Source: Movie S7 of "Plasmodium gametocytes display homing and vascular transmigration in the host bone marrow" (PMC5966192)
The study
The authors infect mice with the rodent malaria parasite Plasmodium berghei and use intravital microscopy to examine where the parasite's sexual transmission stages (gametocytes, which live inside red blood cells) are found in organs such as bone marrow and spleen, and how they behave there.

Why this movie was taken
It is one of a set recording mature gametocytes in living, anaesthetised mice. The host is a UBC-GFP transgenic mouse, expressing GFP (green) in all tissues; vessel walls can be visible through GFP accumulation. Parasites express mCherry (red). Single panel; printed labels mark sinusoids (S), parenchyma (P) and the intravascular space (IV). The clock runs from 0.0 to 39.8 s, 200 frames, about 0.2 s apart. Scale bar 20 µm.

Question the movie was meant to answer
How do individual mature gametocytes behave in this tissue over tens of seconds, do they move or stay in place, and in which compartments?

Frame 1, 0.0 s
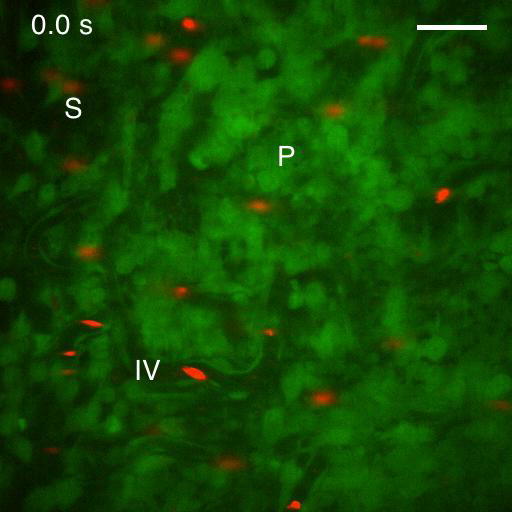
This tissue is spleen, by the authors' legend for this movie; here blood leaves narrow vessels and percolates through sinusoids and a cell-packed parenchyma before returning to the circulation. Host cells carry GFP, so the crowded parenchyma (P) shines, while the sinusoids (S) and the vessel lumen (IV) stay dark, presumably because they hold mostly plasma and weakly fluorescent red cells. A thin GFP-bright wall curves along the IV channel, marking the endothelial boundary.

The mCherry bodies are *P. berghei* parasites, which the legend calls mature gametocytes, each presumably inside a red blood cell that is itself not distinguishable. A gametocyte must eventually be in circulating blood to be taken up by a mosquito. The spleen also filters out stiff red cells, and in *P. falciparum* immature gametocytes are stiff, becoming more deformable at maturity (PMC4423841). So the question is whether these parasites are held, carried by flow, or moving by some other means.

At the start, about two dozen parasites are spread across all three labelled areas. One in the IV channel is sharp, spindle-shaped and roughly 7 µm long, lying close to the vessel's long axis, as a cell squeezed or aligned by flow might. Others are rounder or blurred, many probably above or below the focal plane. A single frame cannot tell which are lodged and which are travelling.

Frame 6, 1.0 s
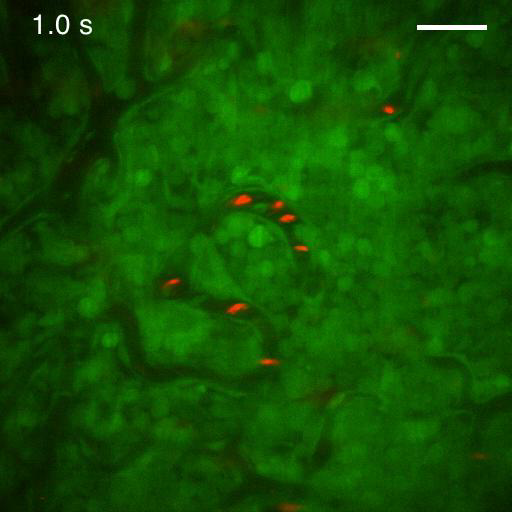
Blood is carrying gametocytes rapidly through narrow vessels, while another group stays in place. In the IV channel and its looping branches, parasites occupy different positions from one 0.2 s sample to the next: the spindle-shaped one is gone from its spot by 0.2 s, and by 0.6 s two elongated parasites lie along the same stretch. Such turnover is far too fast for crawling, so passive transport by flow is the likely cause, although individuals cannot be matched well enough to give direction or speed. Their elongation may partly be motion during scanning, which weakens my earlier reading of squeezing. By 1.0 s, four line the curved vessel beside the parenchyma; whether they slowed there or are new arrivals is unclear.

Several blurred parasites keep their positions through 0.6 s, suggesting retention outside fast flow. Most then fade along with a change in the tissue plane, probably from breathing, so their disappearance is not evidence of release.

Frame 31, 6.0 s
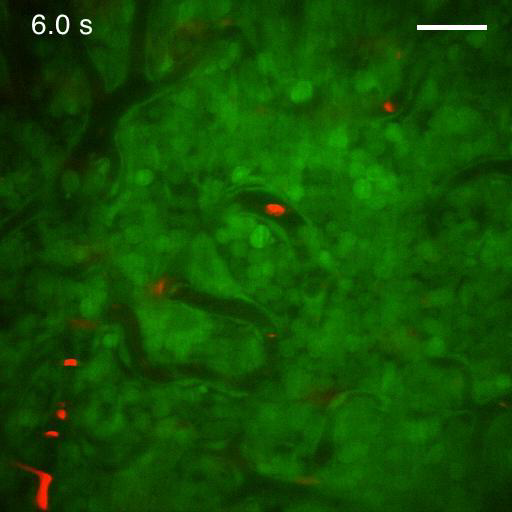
Blood keeps delivering and clearing gametocytes through the looping vessel, while one parasite beside a narrow dark channel holds its position for the full 5 s, apparently retained. The four lining the curved vessel at 1.0 s are gone by 1.8 s, so they had not lodged there. Parasites then occupy the curve, the bend and the lower limb in changing combinations; by 6.0 s the loop is nearly empty of them, although its lumen remains visible. Parasites and streaks in the passage between curve and bend suggest that these segments connect. Flow direction remains unresolved.

A bent streak in a neighbouring vessel is nearly 20 µm long, far longer than a normal mouse red cell. It could be a cell moving during the scan, several in file, or one stretched around a corner, so it is not clear proof of deformability. Faint, fixed patches in the parenchyma could be deeper retained parasites, or autofluorescent or parasite-laden macrophages.

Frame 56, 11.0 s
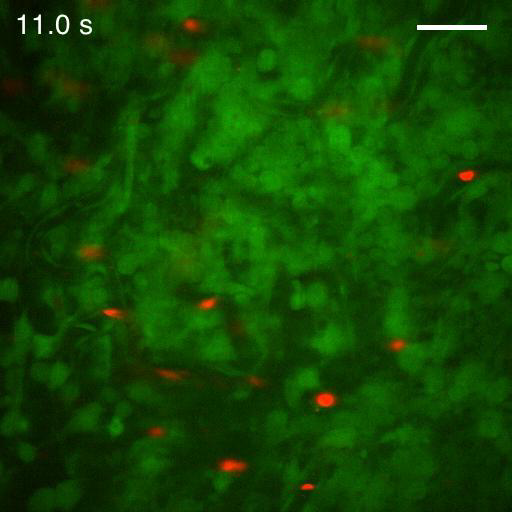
Flow continues to sweep gametocytes through the loop in uneven bursts. At 9.4 s only a couple occupy the curve and bend, but by 10.2 s seven or so lie spaced in file around the curve and along the passage. This further supports the curve and passage being one connected vessel.

Streaks of about 20 µm follow the descending limb at 8.4 and 10.2 s, whereas parasites at the bend are short or reduced to thin specks. One set of cells imaged while moving with the scan in one segment and against it in the other would look like this, so motion is probably a better explanation than deformation, although several cells in file remain possible.

The parasite beside the narrow channel still holds its place at 10.2 s, making retention there more convincing.

At 11.0 s the tissue shifts to another plane, probably with a breath. Many sharp and blurred parasites come into view at once, so they reflect different depths rather than a sudden arrival.

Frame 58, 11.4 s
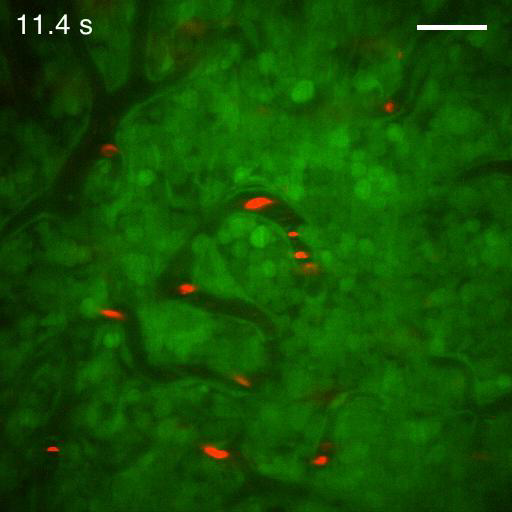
Gametocytes here form two populations, one held in place and one carried by blood. As the tissue moves through focus, at least eight blurred parasites from 11.0 s reappear at the same positions at 11.2 s. Several in a cluster sharpen, and a smear on the opposite side of the parenchyma, already there at 0.0 s, resolves into three small bodies in a row. They fade again at 11.4 s as the usual plane returns, so they were probably retained above or below it rather than arriving and leaving. This makes deeper parasites more likely than autofluorescence for such patches, although uptake by macrophages remains possible.

The round parasite near the narrow channel also dims without moving, consistent with lodging at another depth.

In the loop, positions change between samples, as expected with flow. At 11.2 s the region of the branching vessel, recorded first, is still displaced while the loop, recorded later, is back in its usual plane, so each image is probably scanned from the former toward the latter; the shapes of moving cells can therefore carry direction. The walls then run continuously from the passage around the bend into the lower limb, strengthening the case for one vessel. By 11.4 s four parasites occupy the curve. A parasite near the lower limb's far end at 11.0 s is missing at 11.2 s, and another lies about 3 µm from its place at 11.4 s, so replacement explains it better than a pause.

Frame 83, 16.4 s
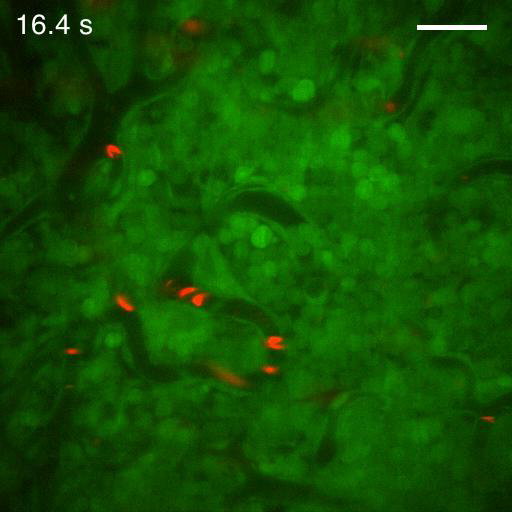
Blood continues to carry gametocytes through this vessel in uneven pulses, without any lodging visibly in the main stream. At 12.2 s the loop holds one conspicuous parasite; by 13.0 s a smear runs from the curve's top down its near side to the passage's tight turn, and at 14.6 s a streak nearly 40 µm long fills the same side. Another streak follows the limb between the next turn and the lower channel at 15.8 s, while bodies at the bend stay short. Cells descending those two segments with the scan would be drawn out like this, which hints at direction there. By 16.4 s the curve is empty while others sit at the bend and around the next turn. These sites suggest one winding vessel serving the whole region.

The round parasite beside the narrow channel stays through 15.6 s, then dims in place at 16.4 s as the focal plane shifts and blurred patches brighten elsewhere, which supports retention. The edge of the large branching vessel is occupied at 13.2, 15.8, 16.2 and 16.4 s at spots up to about 5 µm apart, but is empty between, including at 16.0 s. That fits successive passers-by, perhaps slowing there, better than one retained cell.

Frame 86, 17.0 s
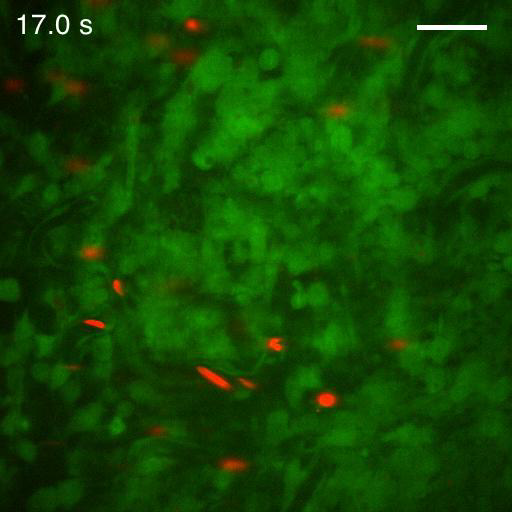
Blood keeps gametocytes turning over in the winding vessel while others stay in place around it. At 16.6 s only about four, mostly small or faint, occupy the loop. By 16.8 s five bright ones fill the bend, lower limb and next turn, continuing the uneven delivery. The bend is occupied in every sample, but shape and exact position change, so successive passers-by explain this better than one lodged cell.

Retention is clearest just outside the loop. A dim smear holds its position through 16.4, 16.6 and 16.8 s, brightening at the last, and at 17.0 s resolves in the same place into a compact round parasite as another tissue shift, probably a breath, changes the focal plane. A blurred parasite already occupied this place at 0.0 s, so it has probably been held for 17 s. Blurred parasites elsewhere appear then too, so they are not new arrivals. The one beside the narrow channel stays put through 16.8 s and is lost only with this shift.

The parasite at the branching vessel's edge vanishes by 16.6 s although the walls remain sharp, as expected of a cell passing by.

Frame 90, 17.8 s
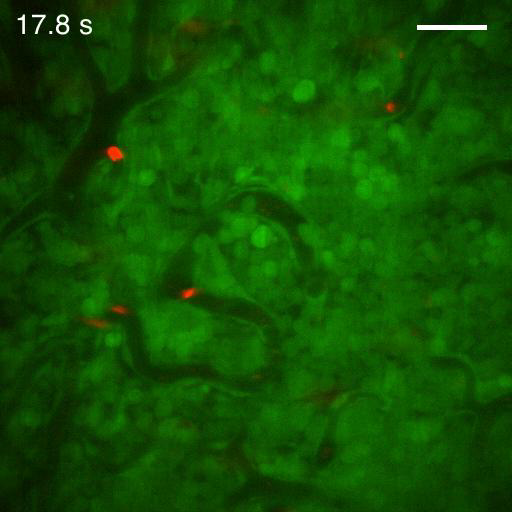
Gametocytes held outside the main stream stay put while the tissue rocks through focus. The round one that resolved just outside the loop at 17.0 s blurs at 17.2 s, is compact again at 17.4 s, then fades in place by 17.8 s. Several blurred parasites near the large branching vessel also keep their positions through 17.6 s. This alternation suggests brief tissue motion, breathing or perhaps heartbeat, rather than repeated arrival and release. As the usual plane returns, a round parasite is again beside the narrow channel, probably the retained one.

Blood meanwhile turns over the loop: parasites occupy the passage, bend and lower limb at 17.2 s, but by 17.8 s only one sits in the passage. At the next turn a pair persists through 17.4 s, disappears at 17.6 s, and a similar, dimmer pair occupies it at 17.8 s. Because the pair was sharp in a similar plane at 17.2 s, passage and replacement explain this better than lodging, though brief slowing there is possible.

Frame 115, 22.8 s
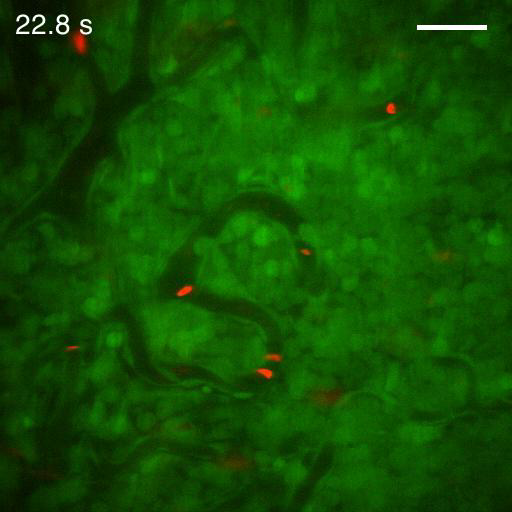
Blood is still carrying gametocytes through the winding vessel in bursts. About three crowd the passage at 18.6 s, seven or so are strung from curve to lower limb by 19.4 s, and only four remain in the loop at 22.8 s. The passage's tight turn is often occupied, but it is clear at 19.8, 20.0, 21.8 and 22.2 s, so cells pass through it rather than lodge there, though brief slowing is possible. At 21.2 s, streaks of roughly 14–16 µm lie near the next turn while parasites in the passage stay short, again as expected from motion during scanning. The lumen now runs unbroken from curve into passage, supporting a single vessel.

Outside this stream, the parasite beside the narrow channel fades around the 20.4 s tissue shift but is sharp in the same place at 22.8 s, now over 20 s of apparent retention. Another, below the loop, becomes more compact during the shift and then blurs without moving, so it too is probably held at another depth.

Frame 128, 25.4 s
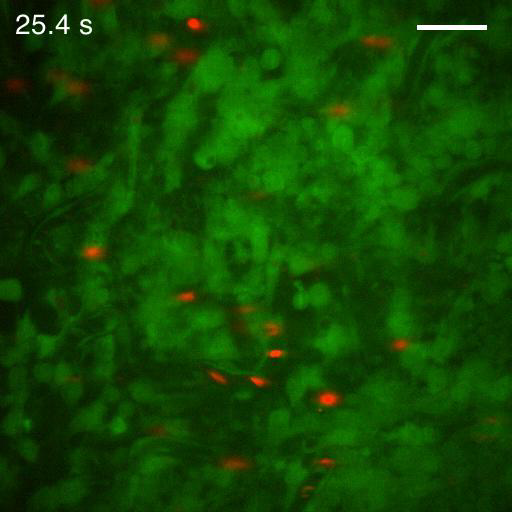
Blood sends several bursts of gametocytes through the winding vessel in quick succession, too fast for any one group to be followed. Four line the top and far side of the curve at 23.6 s, and two remain on those stretches at 24.0 s. By 24.2 and 24.4 s the curve is empty, at 24.6 s a body lies on its descending side, and at 24.8 s three line its top and far side, all gone by 25.0 s. The order of positions therefore gives neither direction nor speed.

Their shapes say more. If scanning runs downward, as the half-settled tissue at 11.2 s suggests, the body of about 11 µm on the curve's descending side at 24.6 s was drawn out by moving with the scan, while those on the far side, about 5 µm long, were not. Blood would then rise on the far side and come down to the passage's tight turn. In the passage, bodies lean across the vessel axis, as they would if carried from the bend back toward that turn, opposite to the curve's stream. With so few cells this remains tentative.

The parasite beside the narrow channel stays fixed through 25.0 s while these pass, then drops from view at 25.4 s as the tissue shifts, probably with a breath. The dim parasite below the loop sharpens in place with that shift, and a blurred one farther down reappears at its 22.8 s position, supporting retention at other depths. The other parasites that come into view are therefore not evidence of new arrivals.

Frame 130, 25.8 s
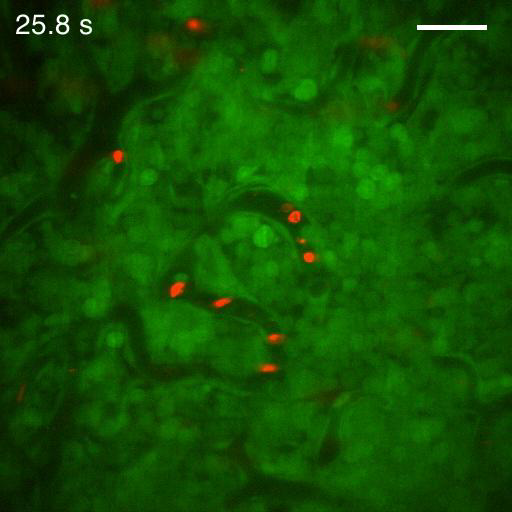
Blood has brought another pulse of gametocytes into the winding vessel. The curve was empty at 25.0 s but now holds three or four compact parasites in file, with others spaced along the passage and bend. Two lined the lower limb at 25.4 s, two sat at the next turn at 25.6 s, and that turn is empty at 25.8 s. These are probably different cells: in the main stream the whole set of positions changes within each 0.2 s, so neither direction nor speed can be taken from such a sequence.

A parasite where passage and curve meet, and two at the bend, appear within about 5 µm of the same places throughout. Brief slowing, replacement and tissue movement could each explain this.

As the usual plane returns, the parasite below the loop, fixed through 25.6 s, fades in place, while a dim one reappears beside the narrow channel. Both fit retention at different depths. The round parasite at the branching vessel's edge need not have just arrived, because that region was out of plane.

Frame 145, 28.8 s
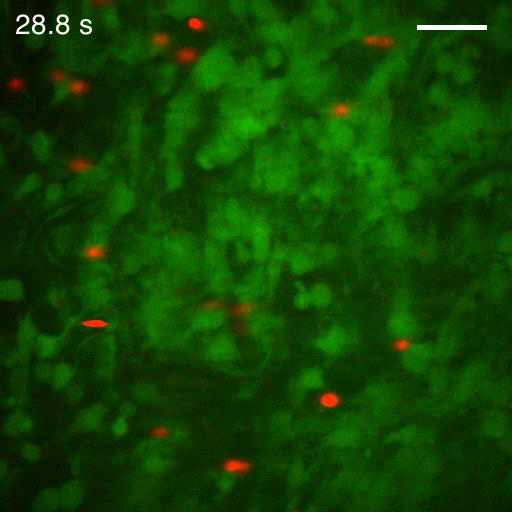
Blood empties the winding vessel of gametocytes and refills it within 0.2 s, showing that the main stream holds none of them for long. At 26.8 s the lumen from curve to tight turn is clear and free of parasites, although both were occupied at 25.8 s; by 27.0 s several are back in curve, passage and lower limb. This supports replacement over lodging there. At 27.2 s two sit in the passage, at 27.8 s a pair crosses the curve, and at 28.4 s the passage holds a group again.

Streaks of roughly 25 and 35 µm follow the limb from the next turn to the lower channel at 28.0 and 28.6 s, while bodies at the bend stay about 3 µm long. Cells descending the limb with the scan and climbing the bend against it would look like this, so blood probably runs from the next turn along the lower limb to the bend. At the branching vessel's edge, a round parasite is gone by 26.4 s and a similar one is there at 27.2 s, again suggesting passage.

The parasite beside the narrow channel remains through 27.8 s. At 28.8 s the tissue shifts, probably with a breath; the smear below the loop sharpens in place, and several blurred bodies near the branching vessel brighten at their earlier positions. They were probably retained at another depth.

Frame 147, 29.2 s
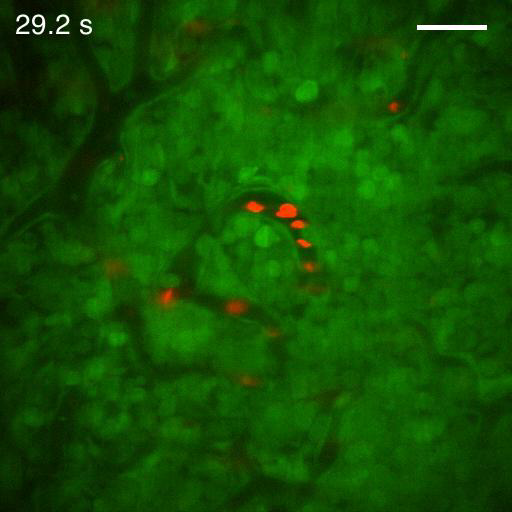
Blood has packed the curve of the winding vessel with gametocytes again, while those outside stay where they are. At 29.2 s about six lie in near single file, some only 5–7 µm apart. The widest may be two touching, and unseen uninfected red cells could fill the gaps. The curve was out of plane at 29.0 s, so this group's arrival was not seen. Parasites blur progressively down the far side, suggesting that the vessel dips there to another depth.

The tissue settled back partway through the 29.0 s scan. Its upper part still shows parasites near the branching vessel sharpening at their earlier positions, and the smear across the parenchyma resolves into three bodies in a row, probably the trio seen at 11.2 s. They have then been held for at least 18 s, and for 29 s if the smear in that place at 0.0 s was the same group. The parasite below the loop fades in place, while the one beside the narrow channel reappears sharp and then dims without moving, consistent with retention at different depths.

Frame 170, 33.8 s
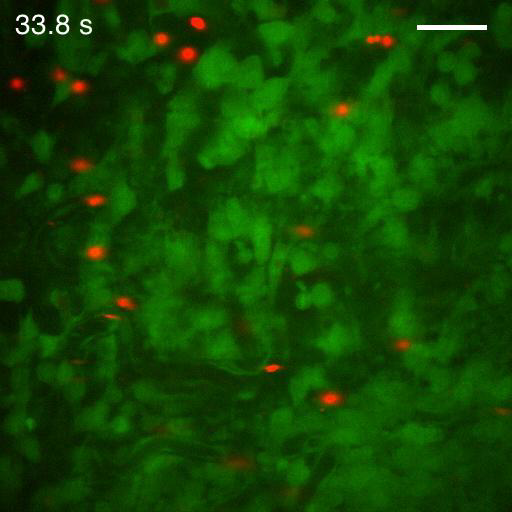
Blood keeps gametocytes turning over in the winding vessel. The file of six in the curve is gone at the next sample: two bodies lie there at 29.4 s, one at 29.6 s, none at 29.8 s, and another pair at 30.0 s. The curve's top is clear at 32.2 s, although its lumen is visible, then occupied again at 33.0 s. A streak recurs at the same corner of a neighbouring vessel at 30.0, 32.0, 32.6 and 33.0 s but is absent at 31.0 and 32.2 s, as expected from cells passing that corner.

At 33.0 s a streak of about 20 µm follows the limb between lower limb and next turn, while small bodies mark the bend. With the scan running downward, this again suggests cells descending that limb and climbing the bend.

The parasite beside the narrow channel stays through 33.0 s, about 32 s of apparent retention. At 33.8 s a large tissue shift, probably a breath, sharpens the parasite below the loop in place and shows the row of three again, still where the smear lay at 0.0 s. The other newly visible parasites mostly reflect depth, not arrival.

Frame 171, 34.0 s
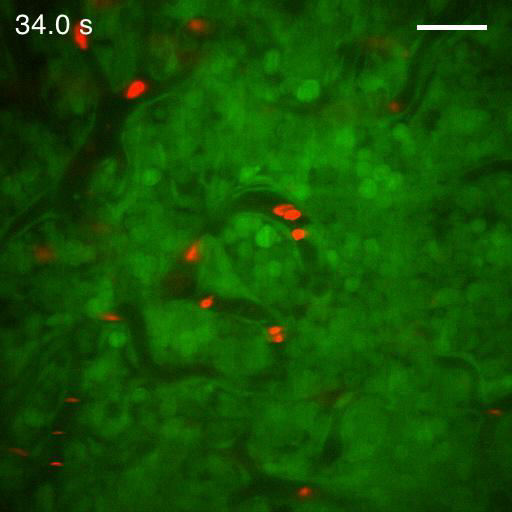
Held gametocytes stay in place as the tissue settles back, while the main stream again contains several. The row of three across the parenchyma blurs at its 33.8 s position, the parasite below the loop dims to a faint smear where it was, and a dim round one is again beside the narrow channel, as expected for retained cells at different depths.

In the winding vessel, two parasites touch side by side on the far side of the curve with a third just beyond, leaving the curve's top clear. Others sit at the passage's tight turn and along the loop. The loop was out of plane at 33.8 s, so neither their arrival nor their direction was seen; the same applies to the two in the branching vessel.

Below and outside the loop, three thin bodies lie in file, about 9 µm apart. They are probably parasites flattened by moving against the scan. Another thin one near the next turn recurs in place at both times, so brief holding or replacement are both possible.

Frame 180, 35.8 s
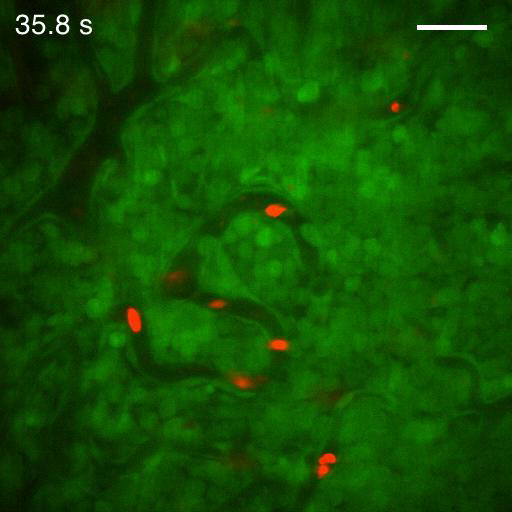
Blood is streaming gametocytes around the winding vessel, and this interval fits two streams meeting at the passage's tight turn. In the limb between the next turn and the lower channel, smooth streaks of 15 µm or more bend with the lumen at 34.8 and 35.6 s, while bodies at the bend are thin at 34.4 s, like the file outside the loop at 34.0 s. With scanning downward, cells probably descend this limb and climb the bend. Bodies in the lower limb and in the passage lean in opposite senses, as expected if cells run along the lower limb to the bend and return along the passage to the tight turn.

The curve fits a second stream: bodies are short on its far side and drawn out on its descending side, so blood probably rises over its top and comes down to the same turn. Its outlet there is not seen and is probably out of plane.

At 35.8 s a compact, roughly 8 µm oval occupies the limb, perhaps during slower flow. The thin body near the next turn is absent at 34.6 and 35.2 s, making replacement likelier than holding.

The parasite beside the narrow channel is sharp again at 35.8 s, now nearly 35 s of apparent retention; the smear below the loop also stays put.

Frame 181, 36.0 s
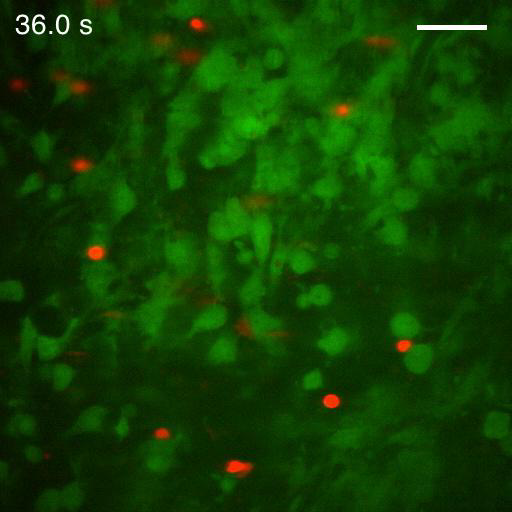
Breathing motion has probably carried the tissue deeper or shallower by enough to bring a different compartment into focus, where gametocytes lie among loosely spaced host cells. The winding vessel disappears entirely, replaced by separate GFP-positive cells, some round and about 8 µm wide, others tapered or with short processes. They are probably leukocytes and macrophages of the splenic red pulp, with the dark gaps holding weakly fluorescent red cells, though morphology alone cannot identify them.

The smear below the loop becomes a compact, round parasite of about 5 µm within 2 µm of its 35.8 s position. A blurred parasite stood there at 0.0 s too, so its apparent retention is about 36 s. A fainter patch farther down likewise sharpens within about 3 µm. Another parasite touches two GFP-positive cells, but one frame cannot distinguish adhesion, uptake or chance contact.

Many parasites here are compact rather than streaked, as expected for slow or held cells, although thin faint ones may be moving. The one beside the narrow channel is simply out of plane.

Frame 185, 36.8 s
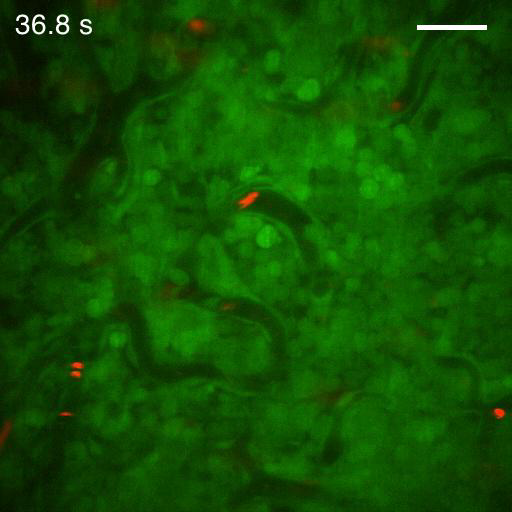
Gametocytes in this displaced compartment are mostly held, even while blood keeps moving others past them. From 36.0 to 36.6 s ten or more compact parasites keep their places among equally stationary GFP-positive host cells, including several that sharpen near the branching vessel. The one touching two host cells also stays within about 1 µm, and a parasite stood in the same place whenever earlier shifts brought it near focus, as at 17.0, 25.4, 28.8 and 33.8 s. Contact in passing is therefore unlikely, though adhesion, trapping and uptake cannot be separated. The row of three is resolved again where the smear lay at 0.0 s, so its probable retention is over 36 s.

By contrast, streaks near the lower limb change at every sample, as expected for carried cells. At 36.6 s the lower part of the scan has begun to return to the winding vessel while the upper part has not, supporting downward scanning. Parasites in the lower limb and next turn then are gone by 36.8 s, leaving one dim body in the passage and what looks like a touching pair at the curve's top.

The parasite beside the narrow channel is back, now nearly 36 s of apparent retention.

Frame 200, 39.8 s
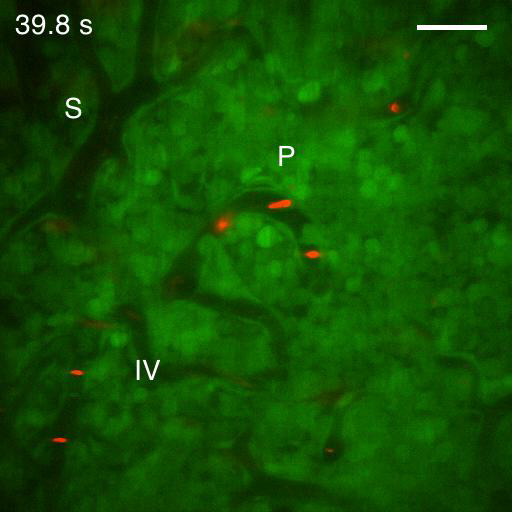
Blood keeps cycling gametocytes through the winding vessel to the end of the recording, while a minority remain held beside it or at another depth. The touching pair at the curve's top at 36.8 s has gone by 37.2 s; another pair lies there at 37.8 s, the curve's top is clear at 38.4 s, and at 39.8 s three parasites are spread around the curve. At 39.0 s a streak of over 30 µm again follows the limb below the next turn while bodies at the bend are thin, in keeping with cells descending the limb and climbing the bend. The labelled sinusoid carries parasites too: two appear at 39.2 s and are absent at 39.8 s with its walls still visible. At 39.2 s, faint GFP-positive bodies show in the loop's lumen, probably leukocytes sharing the stream.

The parasite beside the narrow channel stays put throughout, about 39 s of apparent retention, and the smear below the loop keeps its place, nearly 40 s since it was first visible. No parasite visibly crawls, so flow and retention account for what is seen, though slow migration could be missed over 40 s. Retention could mean adhesion, mechanical trapping or uptake.

